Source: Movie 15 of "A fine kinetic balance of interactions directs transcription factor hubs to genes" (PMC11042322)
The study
The authors use live light-sheet imaging, single-molecule tracking and genomics in early Drosophila embryos to ask how local accumulations ("hubs") of the transcription factor Zelda are targeted to genes. They compare normal Zelda with mutants, including ZF5, in which two zinc-binding cysteines of the fifth zinc finger are changed to serines, abolishing recognition of its usual DNA motifs in vitro.

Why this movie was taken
It is one of a set following Zelda or ZF5 together with transcription of the gene Antp; this one is a ZF5 embryo in nuclear cycle 13. Gray is mNeonGreen-ZF5, seen in the nuclei. Magenta is MCP-mCherry, which binds MS2-tagged Antp RNA, so a spot inside a nucleus can mark ongoing transcription; it has no nuclear localisation signal, so it also gives cytoplasmic background. Single panel, 3D rendering of lattice light-sheet volumes (18.9 µm deep), one about every 5.5 s, for about 4 min 50 s by the printed clock. Scale bar 5 µm.

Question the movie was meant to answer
How is the mutant protein distributed in the nuclei over time, is Antp being transcribed at this stage, and what relation, if any, do the two signals have?

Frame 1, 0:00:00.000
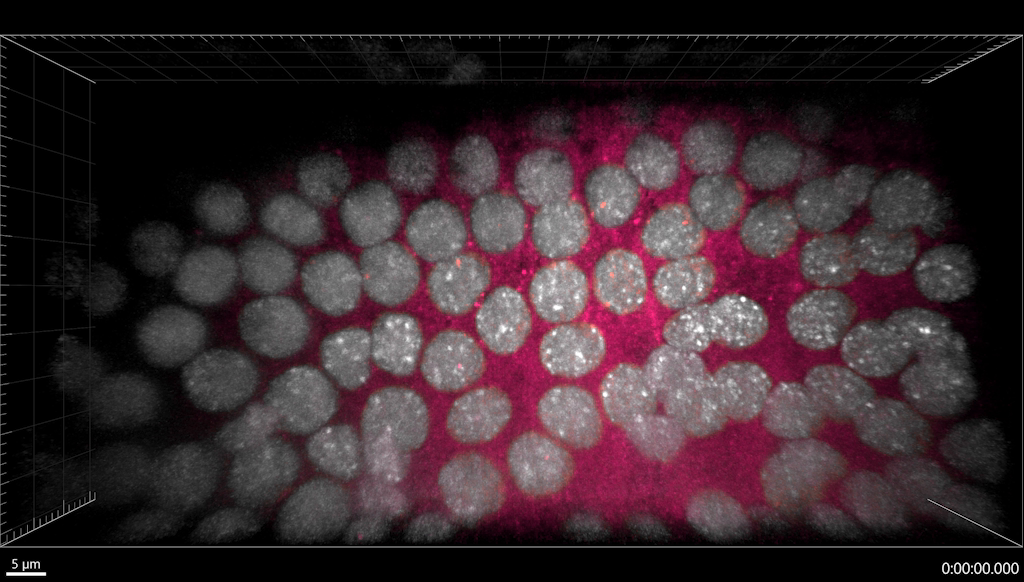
This is a syncytial Drosophila embryo, in which nuclei share one cytoplasm beneath the surface and divide rapidly and nearly synchronously. Maternally supplied Zelda normally enters each nucleus after mitosis, binds CAGGTAG-like motifs, opens chromatin and helps start zygotic transcription, concentrating in short-lived hubs. The ZF5 protein cannot recognise those motifs in vitro, so the movie asks whether it still accumulates locally, and whether such accumulations bear any relation to Antp transcription.

The nuclei are in interphase: they are rounded and smooth-edged, retain ZF5, and largely exclude MCP-mCherry, which fills the cytoplasm between the central nuclei. ZF5 is not uniform. Many nuclei hold several bright foci over a diffuse pool, so clustering survives loss of normal motif recognition; these foci could be residual hubs or, perhaps, protein gathered on repetitive heterochromatin. Nuclei toward the left look smoother, and MCP fades almost to nothing there too, so illumination or depth probably limits detection at the sides. Some nuclei crowd or appear to merge, either overlapping in projection or truly misplaced.

A few central nuclei contain a compact MCP spot, a candidate for nascent Antp RNA. Most nuclei show none, but where MCP itself is barely detected that says nothing about Antp. Similar puncta lie in the cytoplasm and at nuclear edges, so one frame cannot establish transcription. The candidate spots do not obviously coincide with the brightest ZF5 foci.

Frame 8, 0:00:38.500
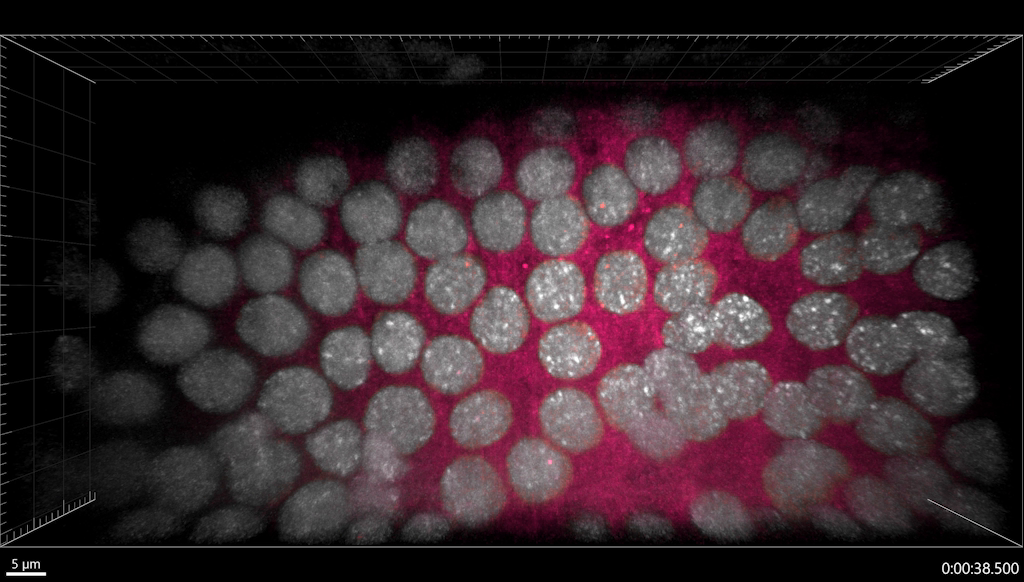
The nuclei stay in interphase, and five of them now give better evidence of Antp transcription. In the upper central nucleus, its right-hand neighbour and a nucleus left of centre, an MCP spot is present in every volume in nearly the same part of the nucleus, varying in brightness, while the cytoplasmic puncta come and go. A spot held in place for over half a minute fits nascent RNA tethered to a chromosomal locus, with polymerases loading and finishing at an uneven rate. Two lower nuclei hold fainter spots: the lower-left one dims near 0:30 without clearly ending, and the one near the bottom has carried its spot since the start and is brightest at 0:38. One central nucleus carries several specks, many near its edge; that is too many for a single tagged locus, so some are probably MCP background at the envelope.

ZF5 foci rearrange within seconds, though some nuclei remain consistently rich in bright ones. The persistent MCP spots show no obvious lasting ZF5 focus at them, although projection limits that comparison.

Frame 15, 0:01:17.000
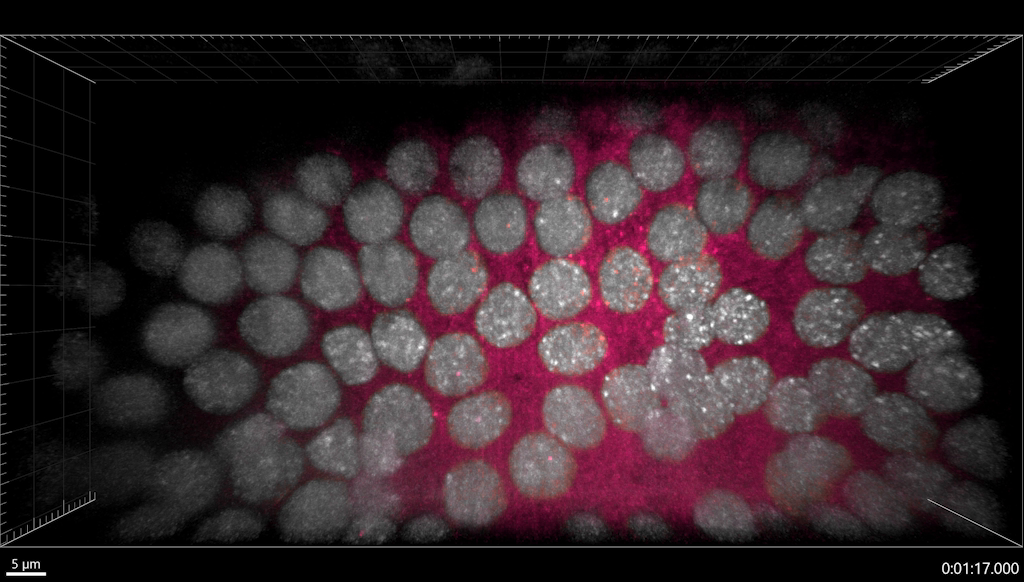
The nuclei remain in interphase, and Antp transcription is confined to a few loci that mostly stay engaged while individual ones rise and fall out of step. In the upper central nucleus the MCP spot holds its intranuclear position, dipping briefly near 1:00. The left-of-centre nucleus and the two lower nuclei also keep their spots. The spot in the right-hand neighbour fades through 1:00 and is no longer detectable by about 1:11, which fits polymerases finishing without replacement, although movement out of good focus could look similar. In the second nucleus to the left of the upper central one, a spot becomes clear at about 0:50 and stays in place. A faint spot had flashed at the same place at 0:27, so this is probably a weak locus raising its output rather than a first onset.

Some other central nuclei gain multiple MCP specks, mostly at one side or along the rim. These are too many for one tagged gene, so they are probably MCP aggregates at or over the envelope.

ZF5 foci keep rearranging without an overall gain or loss of clustering. No bright ZF5 focus visibly accompanies the new or fading spots, though small or brief associations could be missed.

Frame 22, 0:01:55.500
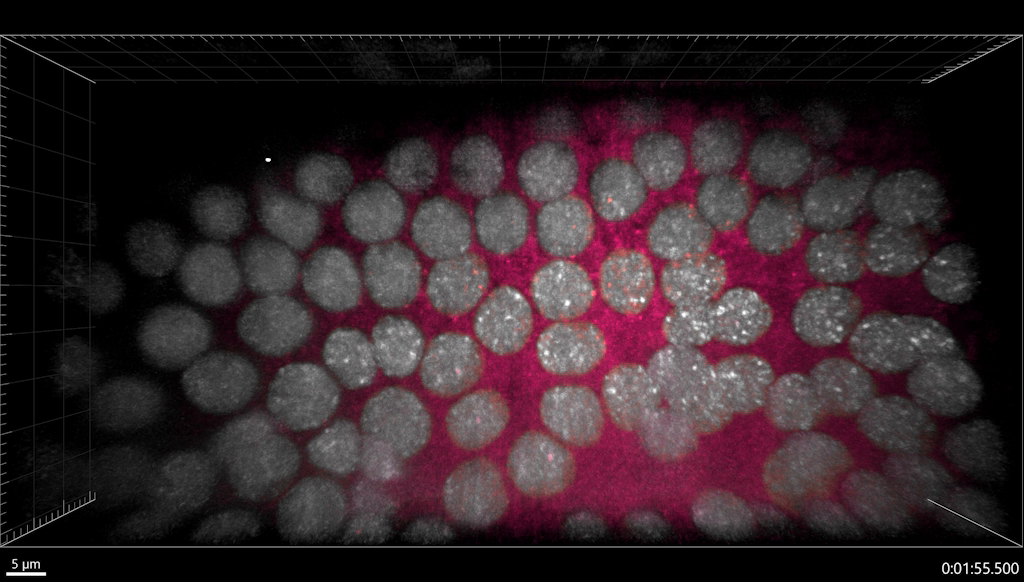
The nuclei remain in interphase, with ZF5 retained inside smooth outlines and no sign of chromosome condensation. Antp loci stay few and unsynchronised, and one that had gone dark recovers. In the right-hand neighbour of the upper central nucleus, the MCP spot reappears at 1:28 close to its former place and then holds, so its loss was a lull of about 15-20 seconds or a lapse in detection rather than a lasting shutdown. The upper central spot is present in every volume, brightening around 1:39, as expected if polymerases keep reloading an active locus. The spot near the upper-right rim of the left-of-centre nucleus also persists. The second nucleus to the left drops to a faint, flickering spot from about 1:28. Of the two lower nuclei, one keeps its spot and the bottom one dims near 1:35 and returns, so a brief disappearance need not mean that the gene has shut off.

The speckled central nuclei keep changing their number and pattern of rim specks between volumes, supporting MCP background there.

ZF5 keeps many foci; some bright ones last several volumes while smaller ones rearrange. A ZF5 focus lies beside the upper central spot only now and then, as chance overlap would give, but from about 1:44 a bright focus sits next to the spot in the lower-left nucleus.

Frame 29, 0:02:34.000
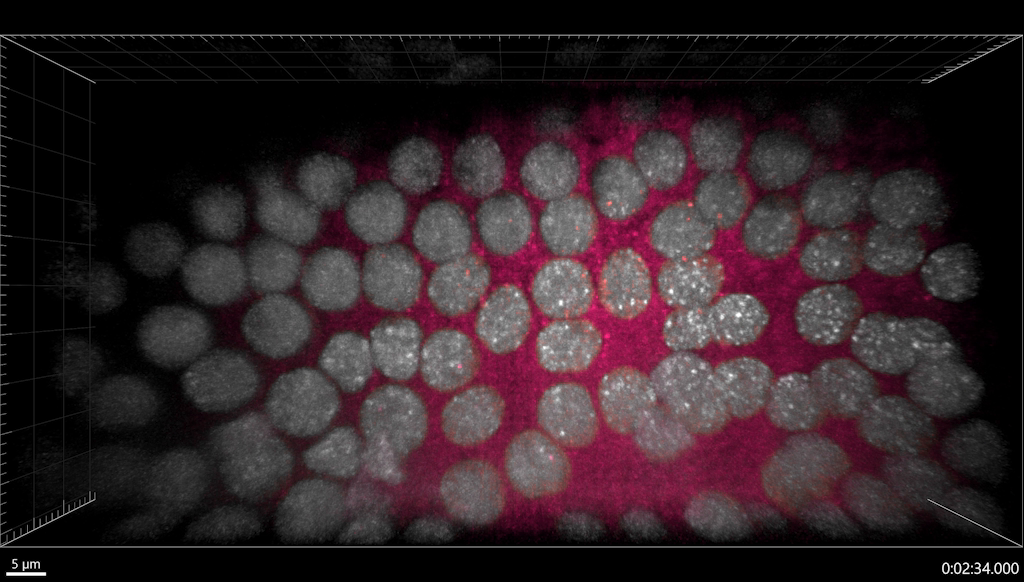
Antp transcription stays limited to a few nuclei in interphase, but several loci now look continuously engaged. In the upper central nucleus, the MCP spot keeps its place, brightening around 2:06 and 2:28. Its right-hand neighbour and the left-of-centre nucleus hold their spots through every volume, the latter shifting slightly inward from the rim. These have lasted far longer than the flickering cytoplasmic puncta, as expected if new polymerases keep replacing those that finish. The second nucleus to the left shows only a faint flicker at its old place, perhaps a locus near the detection limit. The spot in the bottom nucleus disappears from about 2:12 and is back at 2:34, and the nucleus just below and to the left of the upper central one shows an interior spot intermittently.

ZF5 remains clustered, with no general gain or loss. Its foci sit near the upper central spot no more often than elsewhere in that nucleus. In the lower-left nucleus, however, a bright ZF5 focus stays within about 0.7 µm of the MCP spot in nearly every volume. This is the clearest pairing so far; it could mean that ZF5 gathers near that Antp locus, or simply that a long-lived focus overlaps it in projection. The nuclei richest in foci are not those with the clearest MCP spots, so clustering alone does not predict Antp activity here.

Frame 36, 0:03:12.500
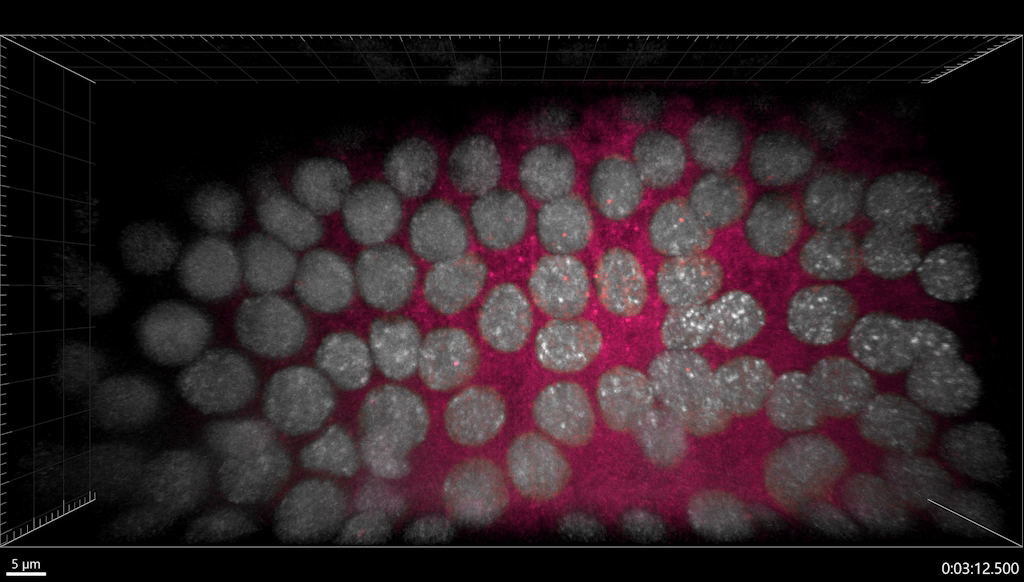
Two Antp loci fall silent while others continue, in nuclei that remain in interphase with smooth outlines and ZF5 retained. In the left-of-centre nucleus, the MCP spot that had been present since the start is clear at 2:39, barely detectable at 2:45 and then absent. The bottom nucleus loses its spot after about 3:01. Both nuclei stay in view and the cytoplasmic MCP is little changed, so these are probable ends of transcription periods, with polymerases finishing without replacement, although a move of the locus to a poorly imaged depth cannot be excluded.

The upper central nucleus, its right-hand neighbour and the lower-left one keep their spots throughout, flickering in brightness, as expected if polymerases are repeatedly reloaded. The nucleus just below and to the left of the upper central one carries a spot that appears about 1.6 µm from its former place at 2:45, although the ZF5 pattern around it does not rotate, and then recurs there. Two loci or an MCP speck may therefore be involved. The second nucleus to the left shows almost nothing at its old place.

ZF5 foci brighten, fade and rearrange between volumes, with no sustained change in clustering. A bright focus still often lies beside the lower-left MCP spot, but not beside the other two persistent ones, and nuclei densely filled with foci can lack a clear spot. A stable, bright ZF5 cluster is thus not visibly needed at active Antp.

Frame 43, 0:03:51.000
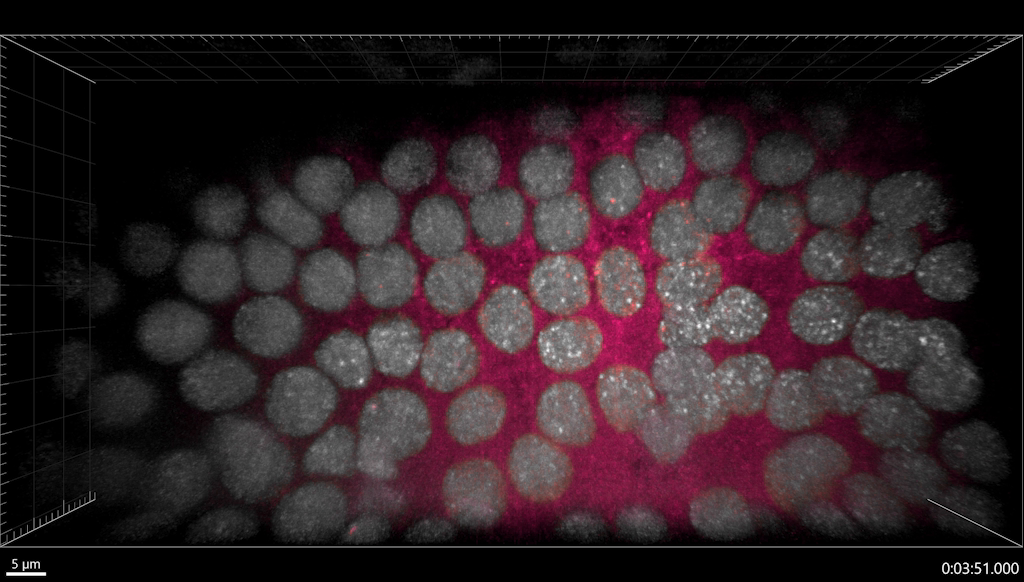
Antp transcription continues at several loci, with no general decline, while the nuclei stay in interphase with ZF5 retained inside smooth outlines. The upper central nucleus shows its MCP spot in every volume, brightening at about 3:40 and still clear at 3:51. Its right-hand neighbour also keeps a spot throughout, dimmer in some volumes. In the second nucleus to the left, a spot returns at 3:18 near its earlier place and recurs, brightest at 3:40, which fits a low-output locus that pauses and restarts. The spot in the nucleus below and to the left of the upper central one recurs at one position until 3:45. The lower-left spot becomes more erratic from 3:18, strong at 3:34 but near the detection limit at 3:51, perhaps as polymerase loading becomes patchier. The left-of-centre locus stays silent.

A focus-rich central nucleus also shows a speck in its interior at 3:12, 3:18 and 3:34, but it has many others at its rim, so this is weak evidence for transcription.

ZF5 foci keep rearranging, and the richest nuclei remain rich. A focus is still often found beside the lower-left MCP spot even as that spot becomes erratic. The presence of ZF5 beside the locus therefore does not by itself keep output steady.

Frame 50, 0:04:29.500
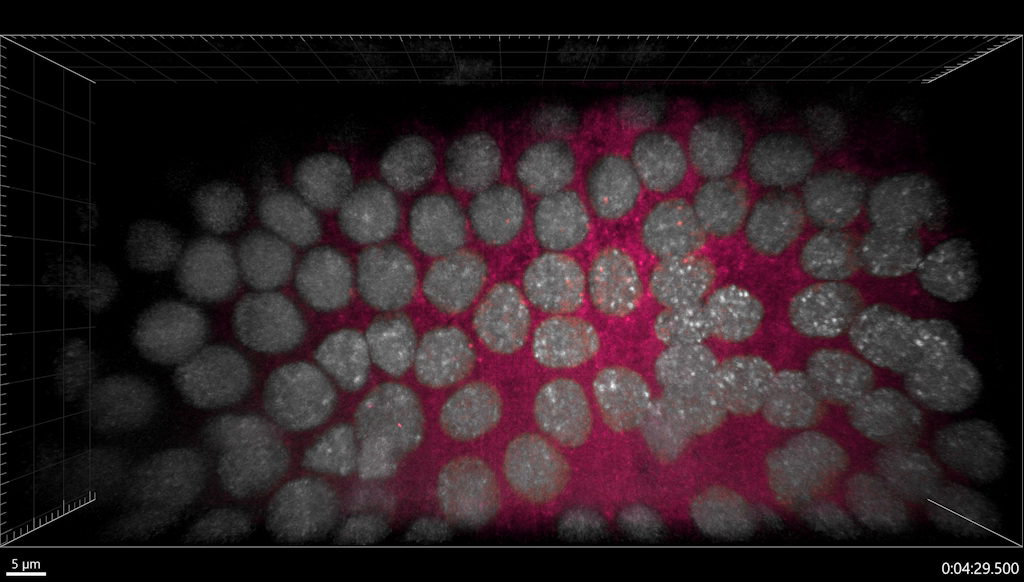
Antp transcription persists at the longest-lived loci while another fades, and the nuclei remain smooth-edged and in interphase. In the upper central nucleus, the MCP spot is present in every volume and brightest near 4:02-4:07. Its right-hand neighbour also holds an interior spot throughout, brightest at 4:24. The second nucleus to the left keeps a weak spot in nearly one place, clearest at 4:18. The nucleus below and to the left of the upper central one again shows a spot, though its position wanders by more than a micrometre, so it is less certainly one tethered locus.

The lower-left spot is last clear at 3:56, is not detected from about 4:02 to 4:18, and returns only faintly by 4:24-4:29. The brighter punctum beside that nucleus at 4:29 lies at its rim, in or over the cytoplasm, and is probably MCP background. Polymerases finishing with little replacement would explain the fading. Because neighbours stay active, it is a change at that locus and not a synchronous shutdown before mitosis.

ZF5 still forms shifting foci; some central nuclei look less punctate late on, partly because the signal of every nucleus slowly fades, probably by bleaching. The upper persistent spot sits in a nucleus with few bright ZF5 foci, while focus-rich nuclei often lack a clear spot. Antp output therefore shows no general dependence on stable ZF5 clusters, though brief contacts cannot be excluded.

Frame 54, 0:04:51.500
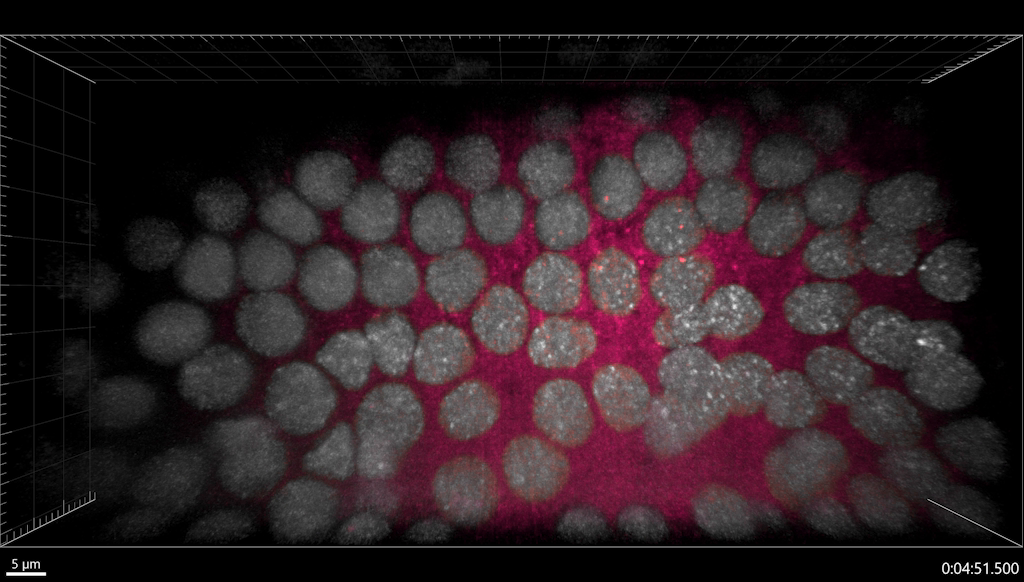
A few Antp loci stay active to the end of the movie in nuclei still in interphase, with smooth outlines and ZF5 retained. In the upper central nucleus, the MCP spot holds its place and peaks near 4:46, consistent with continued polymerase loading. Its right-hand neighbour keeps an interior spot, with a second speck close by at about 4:40-4:46; these could be separated sister copies, if the locus has replicated, or one could be background. The weak spot in the nucleus below and to the left returns at 4:35, then dims. The second nucleus to the left keeps a faint spot until about 4:46. The lower-left spot is only just visible at 4:35 and then gone, and the left-of-centre and bottom loci stay silent.

ZF5 foci keep rearranging, and none stays with the loci still active. The mutant therefore still clusters throughout, although its overall nuclear signal has faded by about a quarter since the start, in all nuclei alike, probably by bleaching. Antp is transcribed in only a few of the nuclei where MCP can be seen, without visible general dependence on stable, bright clusters. Brief contacts remain possible, and without a normal Zelda comparison, this movie cannot show whether ZF5 alters Antp output.

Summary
In the syncytial embryo, nuclei share one cytoplasm, and Zelda normally binds its motifs after each mitosis to help open chromatin and start zygotic transcription. From 0:00 to 4:51 the nuclei stay in interphase, with smooth outlines, ZF5 retained and no visible chromosome condensation. ZF5 forms many foci over a diffuse nuclear pool. In focus-rich nuclei roughly 40-50% of bright foci are found again within about 0.5 µm in the next volume, against about 10% by chance, and about a quarter to a third after 44 s, so most rearrange within seconds while some last tens of seconds. Nuclear ZF5 fades by about a quarter in all nuclei alike, probably by bleaching; clustering relative to each nucleus shows no general change.

Antp MCP spots appear in only a few central nuclei and are not synchronised. The upper central locus is visible from 0:00 to the end, flickering without going dark for more than a single volume, as expected if polymerases are repeatedly reloaded. Its right-hand neighbour is also active from the start, with a lull from about 1:11 to 1:22. The left-of-centre locus lasts until about 2:40 and the bottom one, intermittently, until about 3:01. The lower-left one lasts until 3:56 and then returns only faintly. Others recur weakly. Loci therefore stop individually, with no coordinated shutdown.

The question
The movie answers partly. ZF5 is clearly nuclear and punctate throughout (0:00, 1:17, 2:34, 3:51, 4:51), so loss of its usual motif recognition does not abolish clustering. Antp is probably transcribed in a few nuclei at this stage. The best evidence is the spots held in the upper central nucleus and its right-hand neighbour for nearly the whole movie; single specks are weaker evidence because MCP also forms cytoplasmic and rim puncta. Activity at the far left cannot be judged, because MCP itself is barely detected there.

No general relation between the signals is visible. At four of the five longest-lived spots, bright ZF5 foci are no more frequent than at other places equally far from the centre of the same nucleus, and focus-rich nuclei often lack a clear spot. The exception is the lower-left locus: a bright focus lies within about 0.75 µm in 45% of volumes, against 8% elsewhere in that nucleus, most steadily from about 1:55 to 2:28. One locus in projection cannot separate association from chance. Normal Zelda hubs also touch active hunchback only transiently [PMC6307861], so weak pairing need not reflect the mutation. Projection, 5.5 s sampling and focus could hide brief contacts. Without normal Zelda at the same stage, any effect of the mutation remains untested.

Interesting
1. In the lower-left nucleus, a bright ZF5 focus accompanies the Antp spot for tens of seconds (low to moderate confidence that this is more than chance). Measuring three-dimensional distances at many loci, against random nuclear positions and against normal Zelda, would test whether ZF5 is still sometimes enriched at Antp.

2. Several nuclei remain crowded or apparently joined throughout, in the lower centre and at the right. They could be failed separations or nuclei dropping inward after damage, perhaps linked to impaired ZF5, or simply overlap in depth. Uneven, crowded nuclei also appear in the study's nc12 ZF5 movie, but the cause is uncertain. Optical sections, an envelope marker and imaging through the preceding mitosis, compared with normal Zelda embryos, would test this.

3. A few central nuclei repeatedly carry many MCP specks, often at the rim. These are probably MCP aggregates at or over the envelope rather than Antp loci (moderate confidence). Similar specks overlie nuclei in the nc14 movie with normal Zelda, so they are not specific to ZF5. Embryos with MCP but no MS2 should still show them; RNA FISH and an envelope marker would show their content and position.

